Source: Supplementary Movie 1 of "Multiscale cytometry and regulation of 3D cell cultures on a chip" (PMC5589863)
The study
The authors build a PDMS droplet-microfluidic chip for culturing, stimulating and imaging hundreds of 3D cell spheroids, and measure cells at the population, spheroid and single-cell levels.

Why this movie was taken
It is part of the basic description of how the chip is operated, before any spheroid has formed. H4-II-EC3 cells (a rat hepatoma line) are suspended in culture medium with about 1% liquid low-melting agarose and encapsulated, about 200 cells per 16 nL aqueous droplet, in fluorinated oil (FC-40) containing a surfactant. The chip has a flow-focusing junction coupled with a step, a long emulsification channel, diverging grooves called rails, and a culture chamber patterned with hexagonal holes called anchors (about 250 µm wide). The images look like transmitted light in grey scale, with no fluorescent marker; no drug is applied. There is a single panel, and the first and last frames show different parts of the chip. The printed clock is min:sec, from 00:00 to 00:49. No scale bar is visible in those frames.

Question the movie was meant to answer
What happens to the cell suspension and the droplets in the different parts of the chip during loading?

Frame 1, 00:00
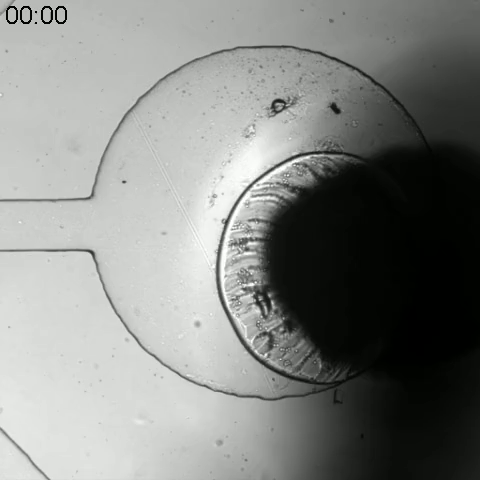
The living part of this system is a suspension of H4-II-EC3 rat hepatoma cells carried in medium with about 1% agarose that is still liquid. Hepatoma cells are normally adherent. Once suspended and deprived of a surface to grip, such cells generally round up and, if brought together, bind each other through cadherins and compact into a spheroid. The chip is built to exploit this: each 16 nL droplet should enclose about 200 cells (roughly 12 million per mL), surrounded by surfactant-stabilised oil that offers no adhesive substrate. The number of cells captured sets the starting size of each spheroid, so even loading matters. The movie asks how the suspension is divided into droplets and delivered to the anchors; aggregation itself takes far longer than 49 seconds.

At this moment the suspension is probably just emerging into the chip, and no droplet or aggregate exists in view. The frame shows what is probably an inlet port: a round reservoir with a punched hole, darkened probably by the tubing, opening into a single channel. A smooth dark line curves around the hole, separate from its rough wall; it is probably the interface between the cell medium and another liquid, presumably oil, that already fills the reservoir. No dense stream of cells fills the channel, so the cells have not passed through yet. Small round bodies lie between this line and the hole; they are probably the first cells, but bubbles or debris would look similar without a marker.

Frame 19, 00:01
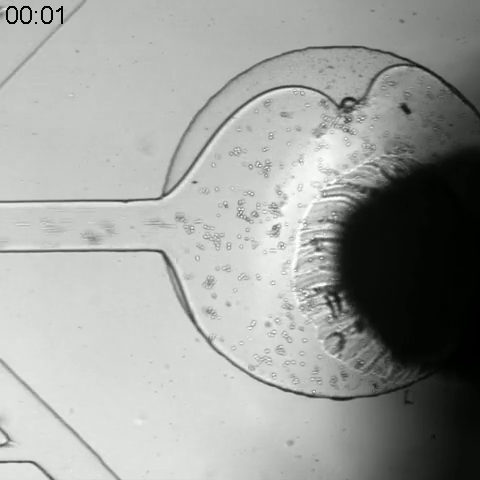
The hepatoma suspension enters the chip as a continuous aqueous plug, pushing out the fluid that filled the reservoir, presumably FC-40. Its sharp, curved front spreads outward from the hole, reaches the channel mouth in about a second and enters, carrying cells with it. The front shows that the two liquids do not mix, so the cells stay in their own medium, while the other phase persists in pockets along the wall, as expected if the oil wets PDMS. The front also catches on a small fixed body and folds around it.

The cells are passive passengers: round and refractile, they drift through the wide reservoir but blur into streaks in the narrow channel, where the same flow must run faster. The agarose is therefore still liquid. Similar bodies near the hole earlier were probably cells too. The cells are not all separate. Many travel as pairs or small clumps, probably incompletely dissociated, though some may merely overlap in depth. Clumps could make cell number per droplet less even.

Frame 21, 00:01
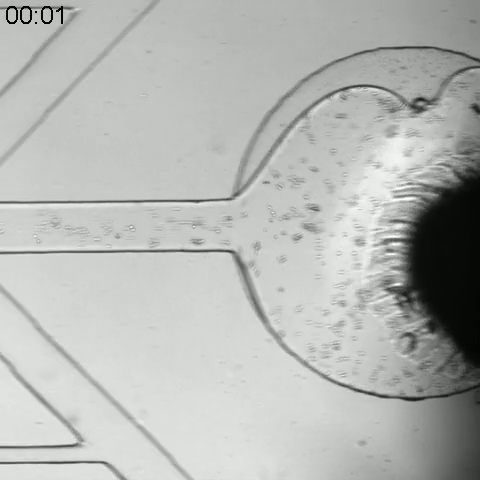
The hepatoma cells have moved from filling the inlet to steady transport down the channel, still as an unbroken aqueous stream with no droplets. The oil-water boundary in the reservoir keeps the same folded shape relative to the walls, so oil is probably trapped outside the main flow path while the suspension passes it.

The view is now travelling with the flow, which smears slow cells and walls in the reservoir but shows several channel cells as sharp, round bodies. Those cells are therefore moving at about the speed of the view, supporting faster transport in the channel. Neighbours that remain streaked must travel at other speeds, as expected when liquid near the walls lags behind the centre.

Pairs and small chains are present inside the channel, so the shear at its entrance has not separated every cell. Uneven capture per droplet remains possible. The flanking channels contain no obvious cells; they probably supply the oil.

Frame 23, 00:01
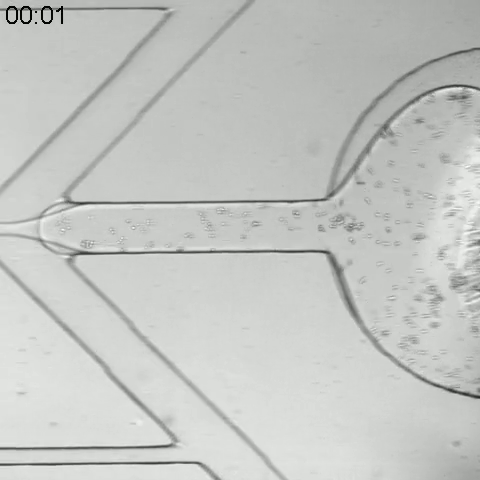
The cell stream now meets the oil at the flow-focusing junction, where it will be divided. The two flanking channels converge there and still contain no obvious cells, strengthening the idea that they carry oil. The aqueous phase pulls away from the walls and tapers into a thin thread, so oil is probably pinching it from both sides. A second, rounded boundary sits inside the taper; it may be the blunt cell-laden front or the same interface curving through the channel depth. Cells reach this rounded end, but none can be made out in the thread, and no detached droplet is visible yet.

The hepatoma cells arrive unevenly: gaps alternate with small groups, and a loose cluster of probably a dozen or more is funnelling into the channel mouth. If these cells are truly bound, they would enter a droplet together; if merely crowded, shear could still separate them.

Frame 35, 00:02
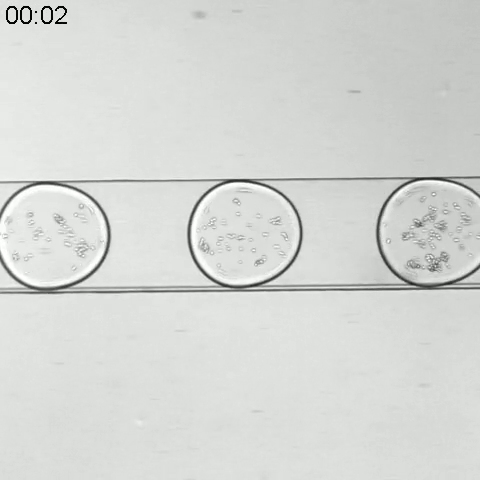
The oil now divides the cell stream into separate droplets, so each group of hepatoma cells is fixed as the founding population of one future spheroid. The stream pushes past the junction and over the step into a wider, probably deeper channel. There it swells, its neck breaks and surface tension rounds the freed droplet, while the blunt tip left behind advances again. The earlier thread and rounded end were probably this neck and retracted tip, caught around one break.

Droplets of similar size follow at regular intervals, separated by oil in which I see no cells, so volume is well controlled. Cell content is less even: the newest droplet holds several dense clumps, its neighbours mostly scattered cells and small groups, consistent with the patchy supply upstream. Fewer than 200 cells can be counted, though overlap in depth hides some. Cells streaked along the rims suggest circulation inside, so the agarose is still liquid. The clumps came with the suspension; this is not spheroid formation.

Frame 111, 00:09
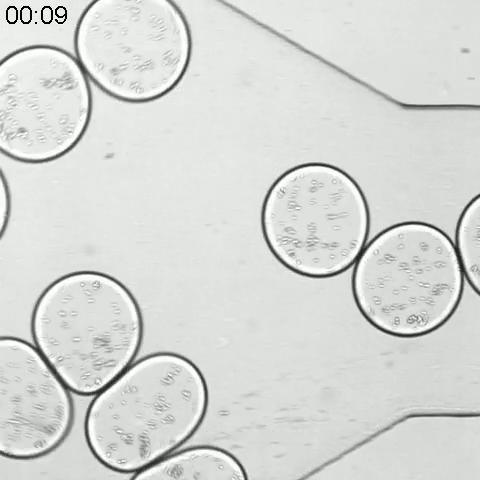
The droplets now leave the narrow emulsification channel and spread into a much wider space, probably the entrance to the culture chamber, carrying their hepatoma cells as separate populations. Flow slows where the cross-section widens, so evenly spaced droplets catch up with one another, flatten side by side at the channel mouth, then round up and slip into a zigzag. They now fan out toward both sides of the widening, so successive droplets take different paths. No groove crosses their path here, so the widening itself and the push of crowded neighbours probably start this spread.

Droplets press together hard enough to flatten, yet none is seen to fuse. The surfactant is therefore probably keeping an oil film between them, which preserves each founding population. Cells remain scattered, with some clumps, and no droplet has a central aggregate. Streaked cells are weaker evidence of circulation here, because the view is also moving. Many of the small bodies scattered along one side keep their places relative to the wall for several seconds while droplets pass, so they are probably deposits on the chip surface rather than cells escaping from droplets.

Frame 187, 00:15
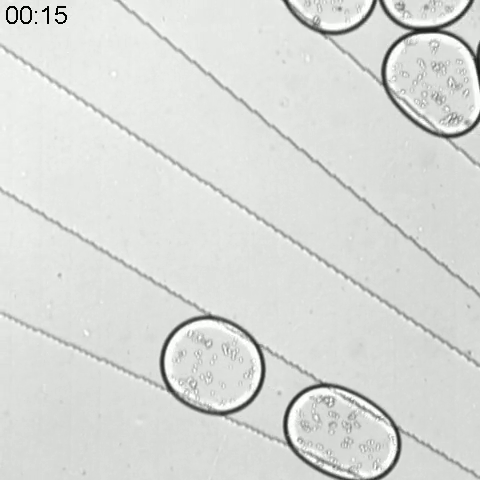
The rails now steer the droplets outward across the chamber, spreading the founding populations of hepatoma cells. Each rail is a groove that widens downstream, and the rails begin beyond the place where the droplets first fanned out. A droplet squeezed under the ceiling lowers its surface energy by bulging into a groove (PMC8470175), so it tends to stay there and is probably drawn toward the wider end, helped by the oil flow. The droplets fit this: they overhang the narrow part of a rail, stretch along it, and the leading one is rounder where the groove broadens. Capture is not complete, as one droplet drifted round and undeformed between rails. Another rail is crowded with droplets pressed together, still unfused.

With slower motion the cells appear sharp, so much of their earlier streaking was probably blur. They remain scattered singles and small clumps; neither reshaping nor transport has gathered them centrally.

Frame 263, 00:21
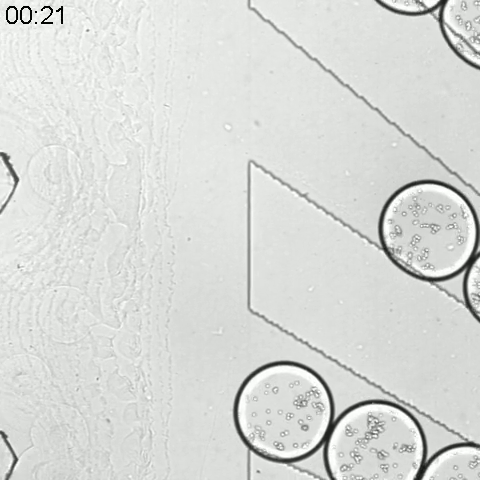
The rails now deliver the droplets to the edge of the anchor array, each holding its own group of hepatoma cells. Droplets keep mainly to the open-ended lanes and leave the closed areas between them largely empty, so the lanes are probably the deeper grooves. Near their ends the lanes are wider than a droplet and the leading droplets are round. The pull from changing shape is therefore probably nearly spent, and oil flow probably does more of the carrying. One droplet is just crossing its lane's end, advancing about half as fast as the leader in the next lane, so flow is not equal across the chamber.

Touching droplets stay unfused. Cells remain single or in off-centre clumps, and their arrangement inside the leading droplet shifts over seconds, suggesting internal circulation in agarose that is still liquid. The first anchors are only partly in view, with no capture yet; the faint rings beside them are probably surface texture, not cells.

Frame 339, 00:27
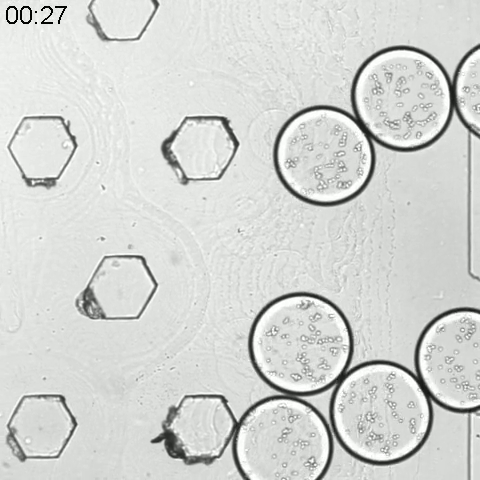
The hepatoma populations now leave their rails and enter the anchor array, but none is captured yet. Beyond the lanes the droplets are round in outline, and oil flow and pushing from behind probably move them. One leader advanced until its rim met the nearest anchor, then almost stopped and slid sideways along the edge. Its follower kept coming and the queue buckled, still without fusion. A second leader is approaching another empty anchor. Droplets are wider than the anchors, so capture should mean bulging partly into the hole, lowering surface energy, probably once the droplet sits more squarely over it.

Inside, the cells rearrange within about a second: a dense group in the stalled leader's follower shifted toward the rim and then spread out. This supports internal circulation in liquid agarose. It also corrects my reading of the larger clumps: at least some were crowded cells, not firmly bound ones, although pairs and short chains remain. Mixing still outweighs settling, and no aggregate has formed.

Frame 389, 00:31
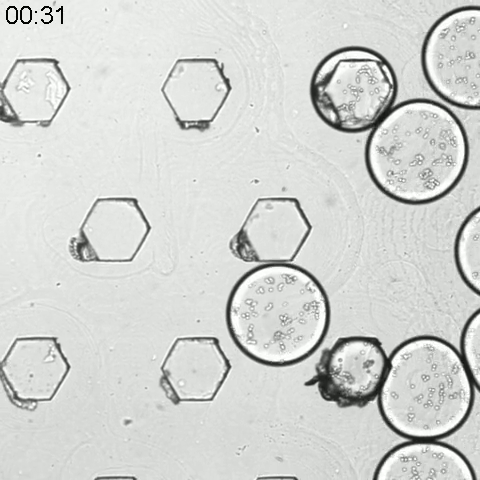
The anchors now capture hepatoma populations, turning moving droplets into separate, fixed culture sites. The stalled leader stayed round while its rim overlapped the anchor's corner, then at 00:28 stretched in and rounded up within about three tenths of a second; the other leader jumped into its own anchor even faster, by 00:29. Corner overlap was enough, so a droplet need not sit squarely over the hole first. Liquid bulging into the deeper hole probably relaxes the interface stretched by confinement. The first droplet then kept narrowing for roughly one and a half seconds until its outline fitted inside the hexagon, whereas the other still overlaps its rim. This goes beyond the partial bulging I expected; anchor depth, wall debris or droplet volume might explain the difference.

Occupied anchors turn newcomers away. One droplet slid past the filled anchor without fusing, overlapped the edge of an empty one, then drifted off it. Corner or edge overlap can therefore start capture but does not guarantee it.

In the more deeply captured droplet, cells crowded to one side and now look darker and fewer, probably because depth puts many out of focus or overlapping. This is flow rearranging cells, not spheroid formation.

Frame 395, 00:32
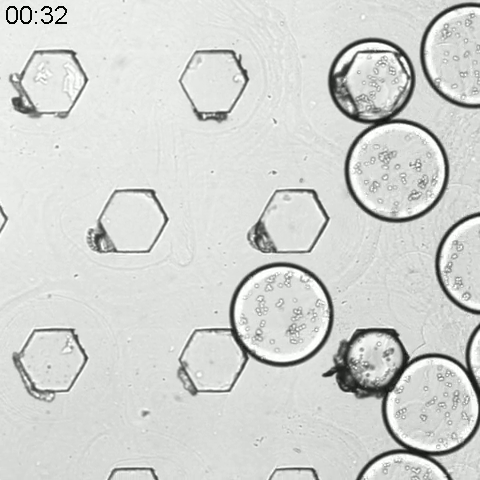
Flow now carries free hepatoma populations around the captured ones, so filled anchors act as fixed posts that pass newcomers deeper into the array. Both captured droplets stay locked to their anchors while a neighbour slides around each without fusing. The one passing the shallower droplet moves quickly toward an empty anchor in the next row. The droplet that slipped off an anchor earlier moves more slowly and now overlaps a corner of the next one; it remains round and wide, so it has not been captured.

The shallower droplet keeps its width over this half second, too short to tell whether partial entry is a stable resting state or a slow one.

Cells show the same contrast. In the fast droplet, clusters on opposite sides turn in opposite senses, which fits paired recirculation rather than rigid rotation, in agarose that is still liquid. In the deeply held droplet they barely move. Capture therefore probably calms internal flow, a condition that should later let cells settle and meet.

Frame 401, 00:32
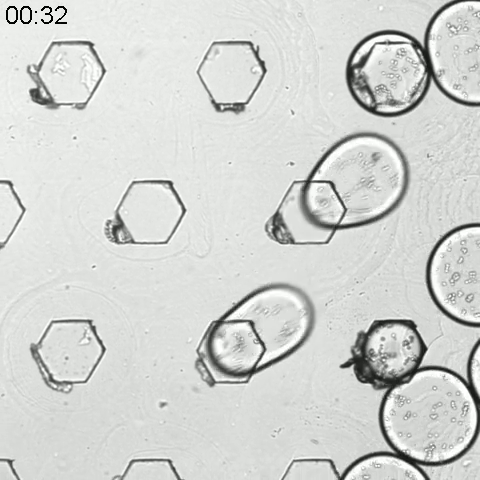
Two more hepatoma populations are being pulled into anchors, repeating the slow approach and sudden snap of the first captures. Each droplet drifted up round until its rim overlapped a corner of an empty anchor, then in less than two tenths of a second stretched toward the hole. Oil flow probably only delivers the droplet; once its interface can bulge into the deeper space, released surface energy draws in the rest. The two are at different stages. One still lies mostly outside, its front blurred by speed, whereas the other has its front across the anchor and its rear rim blurred as it catches up.

Cells streak along the direction of entry while the held populations stay sharp, so this is real, passive transport. Neither droplet visibly breaks or loses cells. The near-simultaneous captures may be coincidence or coupling through displaced oil.

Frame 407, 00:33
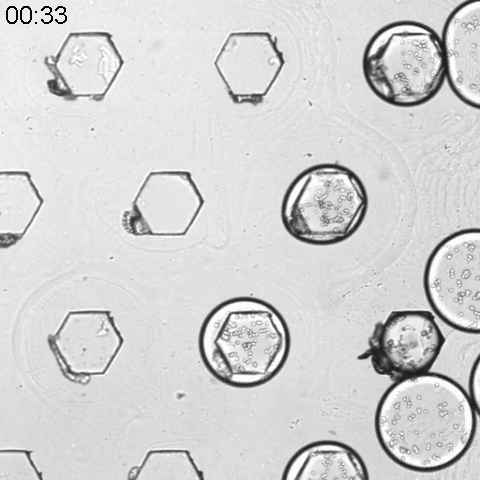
The anchors complete both captures and take a third hepatoma population in the row below, so each now holds a founding group at a fixed site. The two stretched droplets recoiled into rounder, narrower shapes over their anchors in less than two tenths of a second. The third droplet, only overlapping its anchor just before, snapped in equally quickly. Surface tension probably drives both entry and recoil, as liquid filling the hole relaxes the squeezed interface.

All three newcomers still overlap their anchors' rims. The deeply held droplet also did so just after its own snap and then narrowed, so partial entry may be only a first stage.

In the first two newcomers, cells lie mostly over the anchor and hold their positions once entry ends, supporting the idea that capture quiets internal flow. One population is still lopsided, crowded toward its trailing side, while the other is spread evenly. Entry therefore fixes position without gathering cells, and small groups are not yet aggregates. Free neighbours press against occupied anchors without fusing.

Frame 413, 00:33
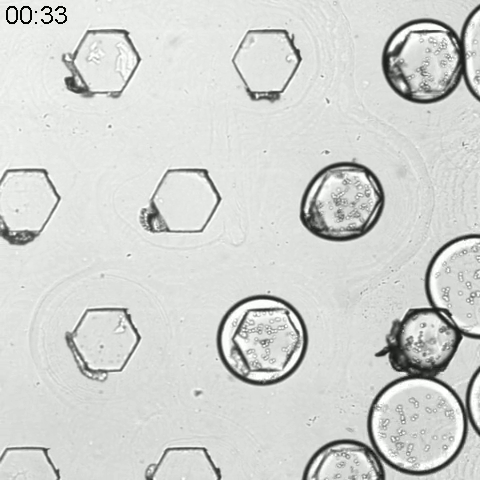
The captured hepatoma populations now stay put while free droplets keep sliding past them. Measured against the anchors, two droplets move onward on opposite sides of the deeply held one. The lower of them reaches the captured droplet in the next row, and the upper one's rim rides over a corner of the filled anchor. There is no snap and no visible fusion.

That overlap qualifies my picture of filled anchors as solid posts: this droplet sits inside its hole, so a neighbour in the shallower space above can probably pass partly over it. The exposed corner may offer too little room to pull the newcomer in.

One recently captured droplet becomes slightly smaller and less round in outline, perhaps creeping further into its anchor after the fast entry; the one with a wide rim overlap barely changes.

Cells in the held droplets keep nearly the same arrangement, including short chains. This supports calmer internal flow after capture, though a fraction of a second is too short to exclude slow settling.

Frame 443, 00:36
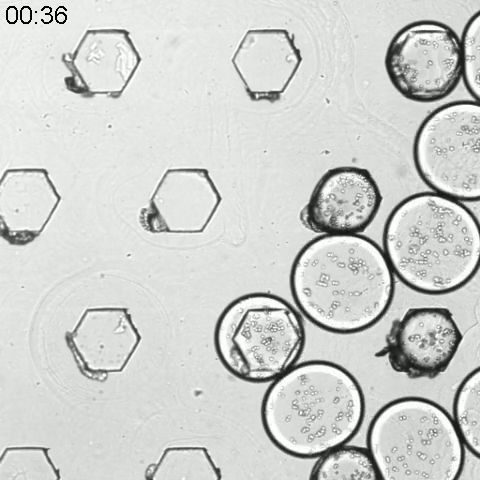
The anchors now draw most of the captured hepatoma populations deeper, so the fast snap followed by slow sinking is not peculiar to the first droplet. The droplet in the second row narrowed gradually over about two seconds until its rim nearly matched the hexagon, and two others narrowed less. Surface tension probably still drives entry, slowed by oil that must drain from beneath each droplet, perhaps through the hexagon's corners. Only the shallowest droplet stays wide, perhaps over trapped oil.

Sinking clears space for traffic. Free droplets slide around the deep ones, and one whose rim overlapped a filled anchor moved off without capture or visible fusion. Neighbours now press the shallow droplet, which shifts slightly downstream but holds.

Cells in the deepest droplet regroup from one side toward the middle. Captured contents are therefore not still; passing droplets probably stir them, or cells are settling. Neither shows adhesion, and no spheroid has formed.

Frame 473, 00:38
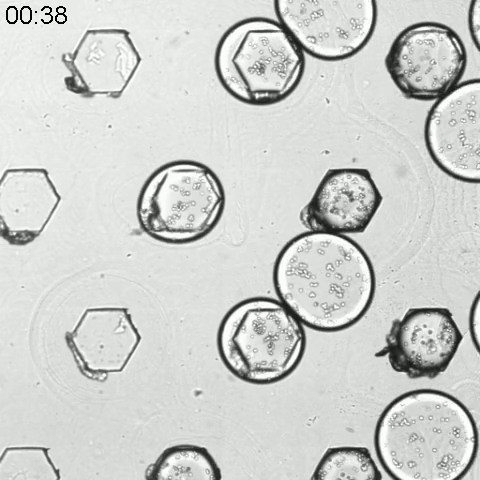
The array is filling by displacement: occupied anchors pass free hepatoma populations on to empty ones, and three more are captured in about two seconds. The first had slid past the shallow droplet before dropping into the bottom row. The last squeezed between the shallow and a deep droplet, touched an empty anchor, stretched into a teardrop and recoiled. Its follower now occupies the same gap. Each anchor still holds one droplet, and no fusion is visible.

Sinking times differ: the bottom-row newcomer nearly matched its hexagon within about a second, whereas the older shallow droplet has narrowed only slightly, so local oil drainage or anchor geometry probably sets the pace.

Cells in the second-row deep droplet rearrange strongly while a neighbour touches it, become much quieter within about half a second once the gap opens, and move again when the next neighbour arrives. This supports stirring by passing droplets over settling. The top-row newcomer looks more crowded than the middle-row one, so capture preserves uneven cell loading. These crowds are not yet spheroids.

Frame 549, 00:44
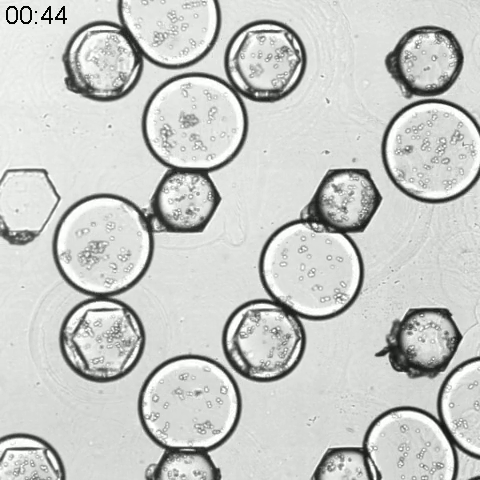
Loading advances deeper into the array: three more empty anchors take a hepatoma population each, one after another over about three seconds, while filled anchors keep passing newcomers on. The first was drawn into a teardrop pointing back upstream before it rounded up. One anchor in the second row stays empty while others fill around it, so the order probably depends on the path each droplet is pushed along, not just on distance. Touching droplets remain separate.

Sinking again differs by anchor. The second-row newcomer fits its hexagon within a few seconds, whereas the older shallow droplet has barely narrowed, which favours local oil drainage or geometry over waiting time.

Captured cells are still being moved. In the deepest droplet, they shift repeatedly as neighbours brush over its rim, and end up around the edge with a clearer centre; the crowd in the top-row newcomer also spreads out. This favours stirring in liquid agarose, and weakens my settling explanation. No lasting aggregate has formed, and visible cell number still varies among droplets.

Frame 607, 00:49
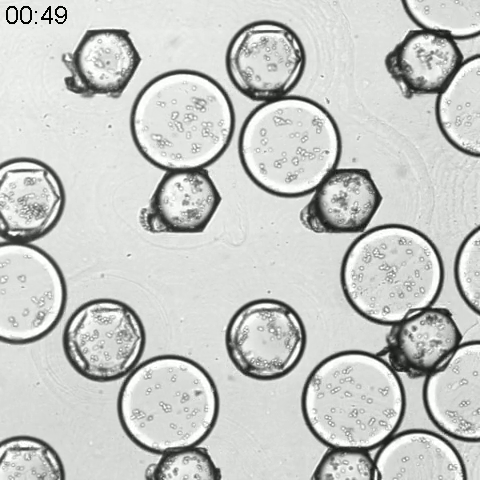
The array in view is now fully loaded: at 00:45 the last empty anchor, in the second row, took the crowded hepatoma population that lay beside it, which overlapped a corner, stretched into a teardrop and rounded up within about three tenths of a second. Every visible anchor now holds one droplet, so the free populations have nowhere to stop here and keep sliding downstream between filled sites. Several ride over the rims of deep droplets without visible fusion, as expected if surfactant keeps an oil film between them.

Sinking remains uneven. One top-row droplet narrows to fit its hexagon over about three seconds, while at least five others, counting those partly in view, stay wider than theirs, again favouring local oil drainage or geometry.

In the deep second-row droplet nearer the chamber entrance, cells change from a ring to central groups, so the clear centre seen in another deep droplet need not be a lasting state either, and the central groups need not be adhesion. Its cells were stirred strongly when a neighbour brushed past early on, but the later regrouping was slow, so weak residual flow or settling may contribute. Wide captured droplets are stirred too: in one, cells shift and leave a clear centre as a neighbour slides around it. Loading thus ends with fixed founding populations of unequal visible cell content, but no spheroids yet.

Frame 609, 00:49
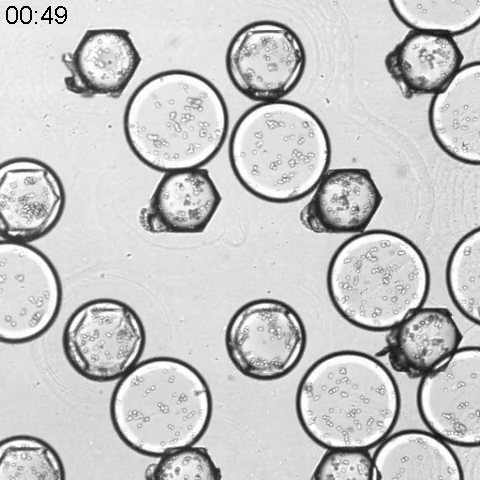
The anchors hold every captured hepatoma population in place while the oil carries the surplus droplets past, so the loaded state withstands continued traffic. In less than two tenths of a second the free droplets slide downstream at unequal speeds. The fastest slips between two filled anchors, over the rim of the deeply held droplet below. Another works around its captured neighbours. None fuses visibly or displaces an occupant.

Cells in a wide captured droplet that no neighbour touches hold their arrangement, and those in one that is touched shift little, while cells in another touched wide droplet and in the deep droplets being rounded keep moving. The quiet wide droplets were themselves stirred a moment earlier as neighbours slid past, so the stillness is momentary and not a property of shallow capture. Contact alone does not always stir cells, perhaps because stirring depends on how oil is driven past each interface. There is still no sign of spheroid formation.

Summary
Rounded H4-II-EC3 hepatoma cells are carried passively by their medium; flow and surface tension decide which cells share a droplet and where it stops. The suspension is already emerging from the inlet at 00:00, and by 00:01 it streams down the channel as singles, pairs and small clumps. By 00:02 oil and the step divide it into regular droplets, setting each founding population. Droplets crowd and fan out from about 00:05 to 00:09, follow the rails at about 00:10–00:21 and reach the anchors at 00:27. From 00:28 they enter empty anchors, snapping in within a few tenths of a second, then often sinking over seconds, probably as surface tension relaxes the squeezed interface. Filled anchors pass newcomers onward, and by 00:45 every visible anchor holds one droplet. No fusion is visible, probably because surfactant preserves an oil film. Cells keep rearranging in captured droplets, deep and wide, so the agarose is still liquid. No spheroid forms, as expected: in other cell lines E-cadherin-dependent aggregation and compaction take many hours (PMC6361217), and in the paper's Supplementary Movie 3 the cell patch in one anchor shrinks to about half its area over roughly 15 hours.

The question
The movie answers the transport question clearly. The suspension enters at 00:00–00:01, breaks into droplets by 00:02, spreads at 00:05–00:09, is guided by rails until about 00:21, and is captured one droplet per anchor from 00:28 to 00:45; surplus droplets then pass through. The cells' fate is answered only partly: they remain mostly scattered, are moved by flow and are not gathered by loading. Overlap in depth prevents checking the stated 200 cells per droplet, and without a viability marker I cannot judge damage from shear. Surfactant, anchor depth and oil drainage are inferred mechanisms. Gelling and spheroid formation lie outside this movie, and settling cannot be separated from flow here.

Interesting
1. Free droplets of similar width carry visibly different cell numbers: rough counts give about 40 to 100 separately visible cells or groups, whereas chance alone around 200 cells would give a spread of about 7%. Founding populations, and so spheroid sizes, may vary beyond chance. Moderately sure, given overlap in depth. Test: count labelled nuclei by confocal imaging, compare with Poisson expectation, and follow each droplet to its spheroid.

2. Pairs and short chains persist from inlet to anchors (00:01–00:49). They may be cadherin-bound remnants of incomplete dissociation that seed aggregation. Fairly sure they exist, unsure they are bound; some dense groups dispersed. Test: finer dissociation or filtering, calcium chelation and E-cadherin staining, then time aggregation.

3. Captured cells move in bursts, mostly while a free droplet brushes past, and often quieten within about half a second when it leaves (00:34–00:49). This happens in deep and in wide droplets. Continued loading might delay or promote first contacts. The motion and its usual link to neighbours are clear; the mechanism and the effect on aggregation are guesses. Test: track cells with oil flow stopped or running, and compare later compaction in anchors with much and little passing traffic.

